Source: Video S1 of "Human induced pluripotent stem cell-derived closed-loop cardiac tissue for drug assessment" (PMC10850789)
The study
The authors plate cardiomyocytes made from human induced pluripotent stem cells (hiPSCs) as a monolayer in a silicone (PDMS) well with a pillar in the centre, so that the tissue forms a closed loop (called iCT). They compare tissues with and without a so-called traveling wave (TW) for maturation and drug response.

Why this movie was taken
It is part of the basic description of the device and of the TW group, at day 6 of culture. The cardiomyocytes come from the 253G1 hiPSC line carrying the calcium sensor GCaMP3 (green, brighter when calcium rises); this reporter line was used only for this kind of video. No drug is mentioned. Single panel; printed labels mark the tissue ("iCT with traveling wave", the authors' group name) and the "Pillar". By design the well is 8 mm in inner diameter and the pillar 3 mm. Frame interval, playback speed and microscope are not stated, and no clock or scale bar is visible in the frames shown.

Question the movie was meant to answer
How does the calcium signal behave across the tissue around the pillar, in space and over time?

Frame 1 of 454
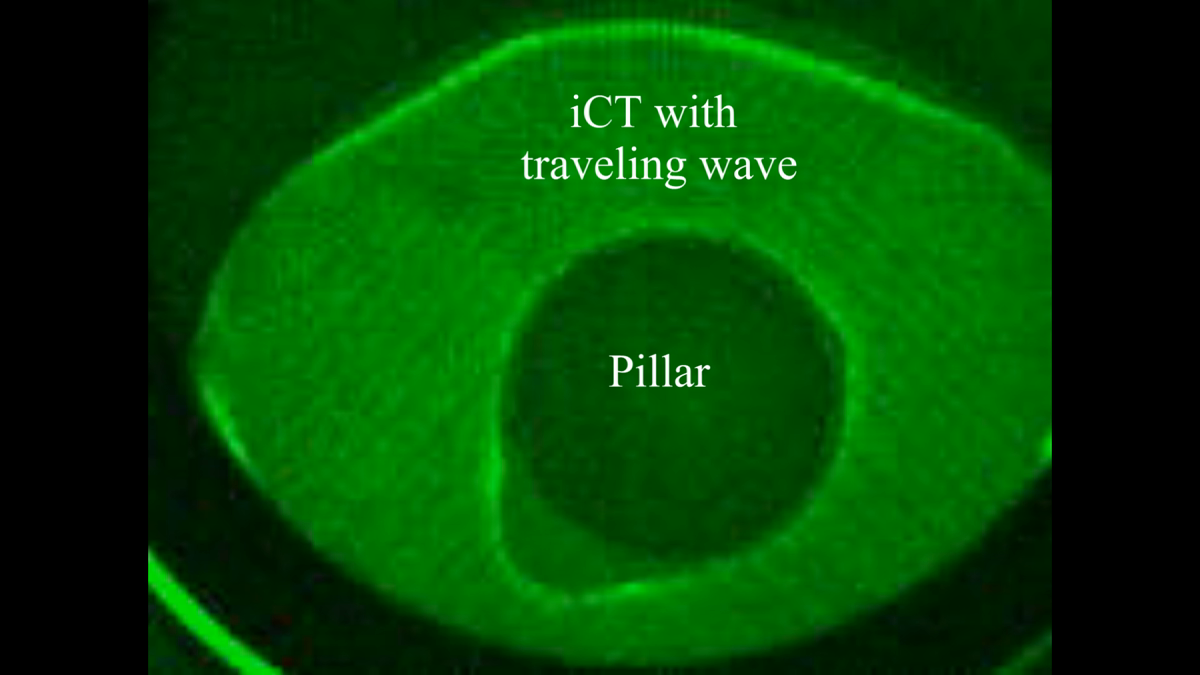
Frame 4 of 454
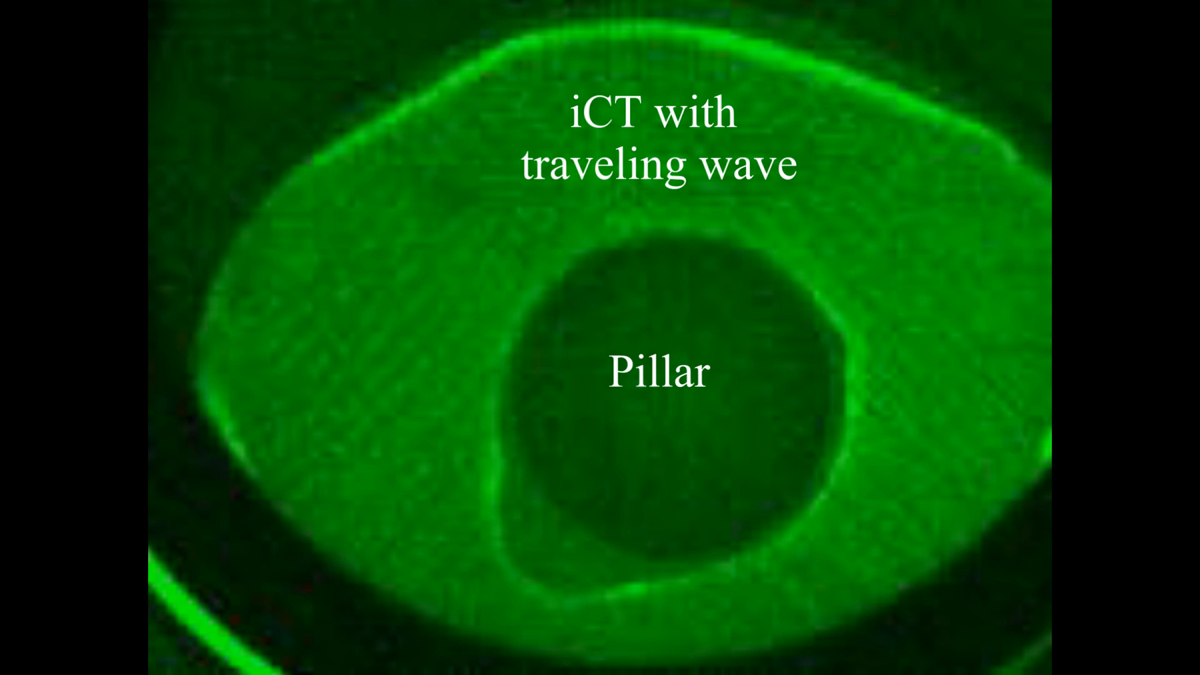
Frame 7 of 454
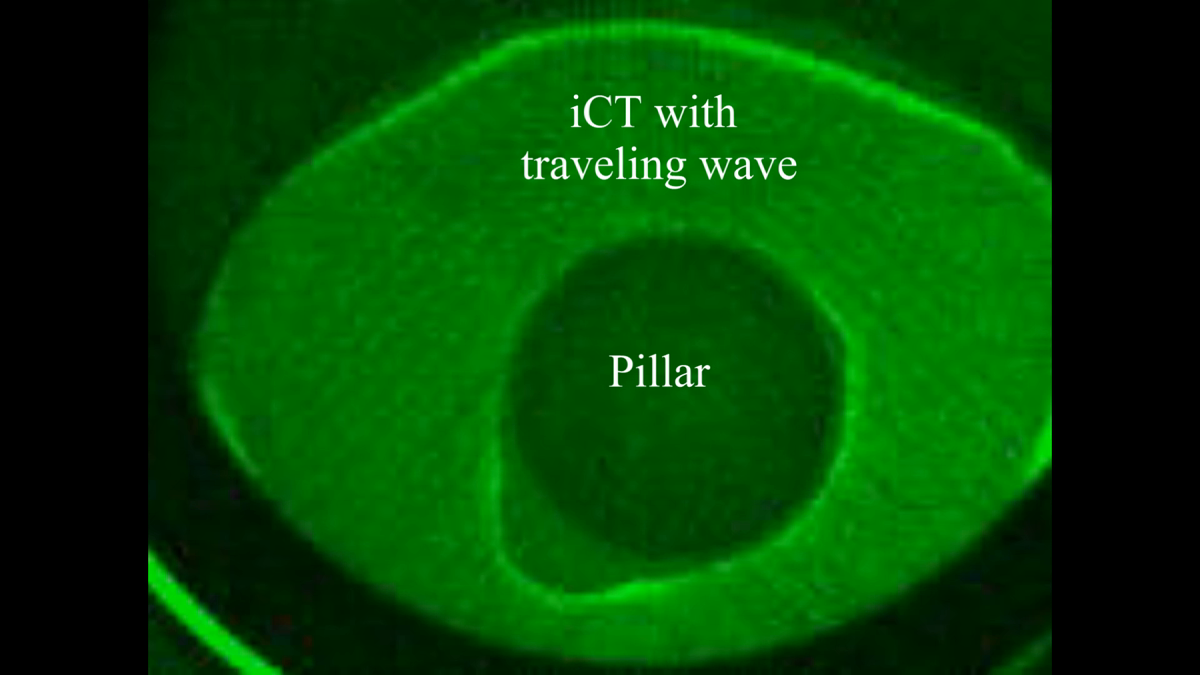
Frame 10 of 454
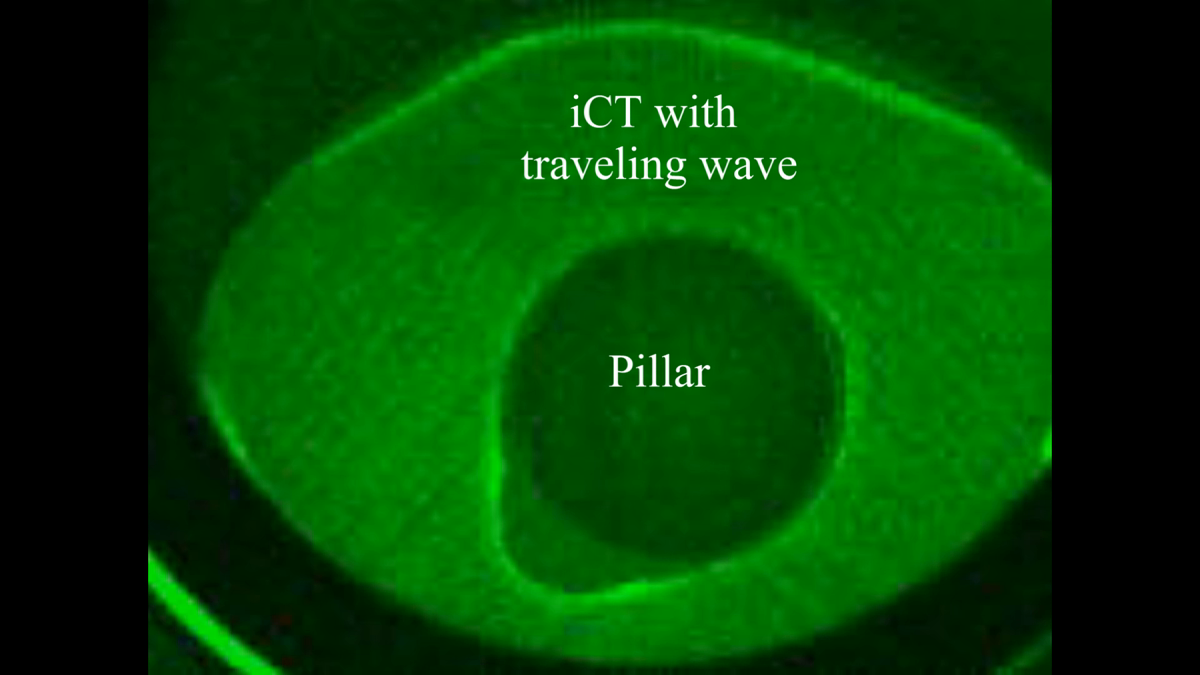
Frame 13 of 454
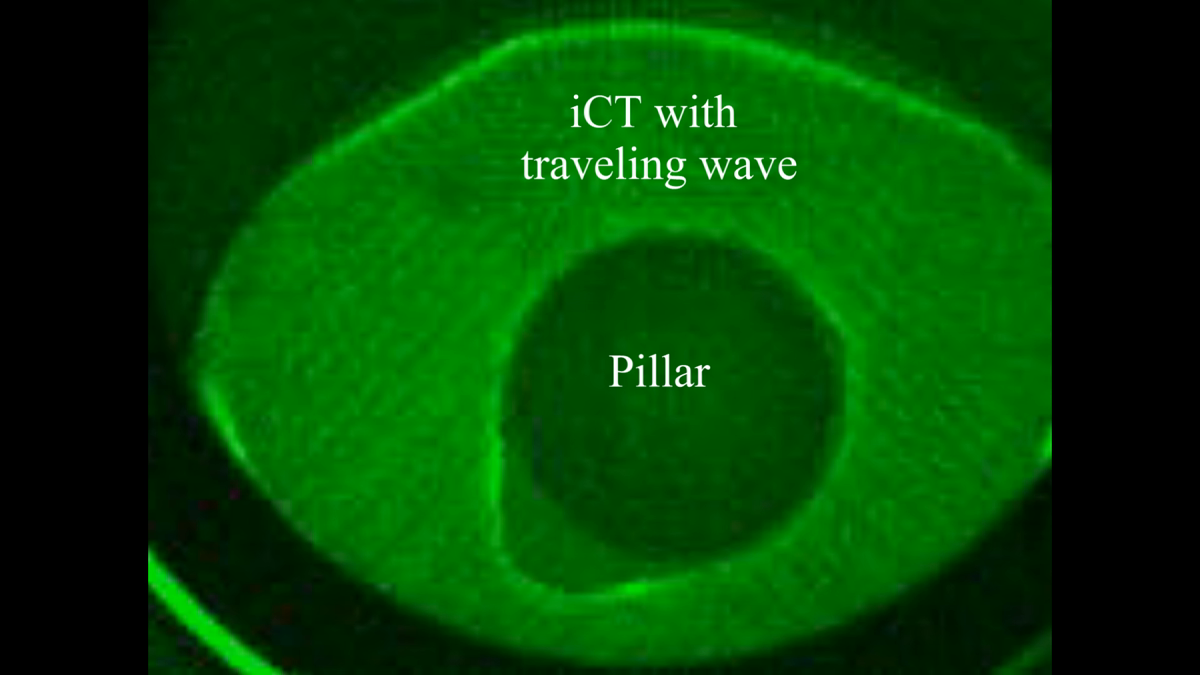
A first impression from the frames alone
Inner tissue leads outer tissue, and the lag can be tested against a uniform-conduction rotor. Tissue near the pillar peaks before tissue further out on every turn, by a little over one frame (about 0.1 turn) in the broad sector and slightly less on the other side. For an ideal wave rotating at uniform local speed around a disc (an involute front), geometry predicts about 0.11 turn of lag at twice the disc radius and about 0.18 turn at roughly 2.4 radii, which is about where the broad sector's outer margin lies. The measured lag fits the mid-sheet prediction. If it really extends to the margin, it would be too small, which would suggest faster conduction in the thick rim or slower conduction beside the pillar. This is a quantitative readout of local conduction that the movie was not designed to give.

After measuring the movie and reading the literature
Circling heart wave curves mostly as geometry predicts
In one ring-like sheet of lab-grown heart muscle, the calcium wave reached the tissue beside the central pillar before the outer tissue on all 37 turns measured, and most of this delay is what geometry predicts for a wave moving at one speed around a hole, leaving only small differences the movie cannot explain.

Limits first: this is one tissue in one movie. The other two movies are brightfield close-ups and cannot test it. Nothing was perturbed, so the mechanism is inferred. And uniform speed does not fit exactly.

One calcium wave circles the pillar clockwise every 12.13 frames. The first reader saw that tissue beside the pillar lights up before tissue further out. It does, on 37 of 37 turns in each of three zones and in 39 of 39 sector-and-distance bins. On the left the delay grows from 0.084 turn at twice the inner radius to 0.154 at 2.44 radii.

A wave circling a hole at one speed cannot sweep like a clock hand: outer tissue has further to go, so the front trails. I computed that front on the real outline with one free number. It matches the measured map to 0.016 turn, a fifth of a frame; a clock-hand front gives 0.052. The test can see conduction differences: it recovered the gradient in 4 of 4 synthetic movies with blur and real noise. Large effects, such as a rim 40% faster, are ruled out, as is anisotropy of 15% or more on the axes tried, on the overall fit. At the outer margin, 8 of 13 sectors agree with the model within 0.01 turn.

Several results go against an exact match. The misfit is about six times the synthetic noise floor. The measured delay is smaller than predicted in 35 of 39 bins. Five of 13 margin sectors, four on the right and one at lower left, fall short by 0.013 to 0.047 turn, and the right middle is short on 37 of 37 turns. A timing tilt across the picture, about half a frame, removes much of this. After that, a mild outward speed-up, a rim 20% faster, slight curvature slowing or a slightly larger opening all fit a little better than uniform speed. These cannot be told apart in this re-encoded, cropped movie.

In the passages and figures I opened, the source paper reports the circling wave and its rate but not this delay; its activation maps come after the wave was removed. The nearest paper opened, from the same group, maps circling waves in narrow rings. Eikonal models of re-entry are established.

Verdict: a real delay, mostly ordinary wave geometry, measured in one new tissue. A large rim or pillar-side conduction difference is not supported; a small one is neither shown nor excluded.

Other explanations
1. Faster rim or slower pillar-side tissue (first reader). For: lag is below the model in 35 of 39 bins; +10% outward or rim +20% fits slightly better after plane removal (0.0099, 0.0100 vs 0.0107); on the left alone rim +20% is 0.0110 vs 0.0113. Against: without the plane they are worse (0.0179, 0.0175 vs 0.0161), and 8 of 13 outer-margin sectors match the uniform model. An opening edge placed 3-6 px further out, or curvature slowing, fits as well or better. A large effect (rim +40%, or gradient of 30%): under 0.05. A small one (10-20%): about 0.3.
2. Side-to-side speed difference (about 8-10% per 100 px, right faster). For: SD falls to 0.0129, or 0.0116 with a vertical term; the right lag is low on 37 of 37 turns. Against: a plane of timing offsets (0.014 turn per 100 px in x) does slightly better (0.0111 x only, 0.0107 full); readout, re-encoding or tilt could give it (inference). About 0.3.
3. Anisotropy. A 15% or 30% speed difference along one axis does not help: best 0.0160 (15%) against 0.0158 for the same code without anisotropy, all others worse; with plane, best 0.0122 vs 0.0107. About 0.05.
4. Curvature slowing. Worse without the plane (0.0185 at 2 px, 0.0230 at 5 px), slightly better with it at 2 px (0.0096). A small contribution is possible, about 0.3.
5. Blur or thickness producing the lag. Synthetic blur does not hide or create a gradient. Under 0.03. Contraction at the edges was not separated from calcium signal.
6. Later calcium rise without later activation: upstroke and peak agree, but no voltage signal exists. About 0.03.

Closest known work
Nearest, opened: PMC7070090, the same group's GCaMP3 rings around a 3 mm pillar with activation maps of zero, one or two circling waves, 2.40 Hz for one wave on day 6 and about 2 cm/s. Same: re-entrant calcium wave around a pillar. Differs: thick narrow rings (about 0.43 mm on day 2); the passages read do not analyse lag across the width. Left as new: only the measured lag and its fit to a uniform-speed front in one wide sheet.
PMC7031392, opened: ring model; one speed per ring from perimeter and propagation time.
PMC13628559, opened: eikonal simulation of re-entry around scars, in good agreement with monodomain simulation apart from curvature effects. Same front model; simulation only.
PMC6062105, opened: isochrone curvature in monolayers with micro-obstacles, not rotation round one hole.
PMC9411171, PMC4764807: not opened, search results only; models of spirals around or pinned to obstacles. That a wave pinned to a disc in a uniform medium has an involute front is established knowledge; no paper opened for it.

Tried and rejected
Rigid spoke and free function of angle. Large radial gradients, strongly fast rim, slow or fast inner band. Anisotropy of 15% and 30% at four angles. Strong curvature slowing (5, 10 px). Not rejected: +10% outward, rim +20%, curvature 2 px, larger opening, all only with a timing plane. The local speed map shows slower values at the outer margin (295 px per turn at 4-10 px from the edge against 409 in mid-sheet), which goes against a fast rim, but smoothing at edges and the printed label make it unreliable. Absolute speed cannot be read: no clock. If the earlier paper's 30 frames per second applied, about 2.5 Hz and 2.5 cm/s; inference only. Further searches found no report of this lag in such tissue.

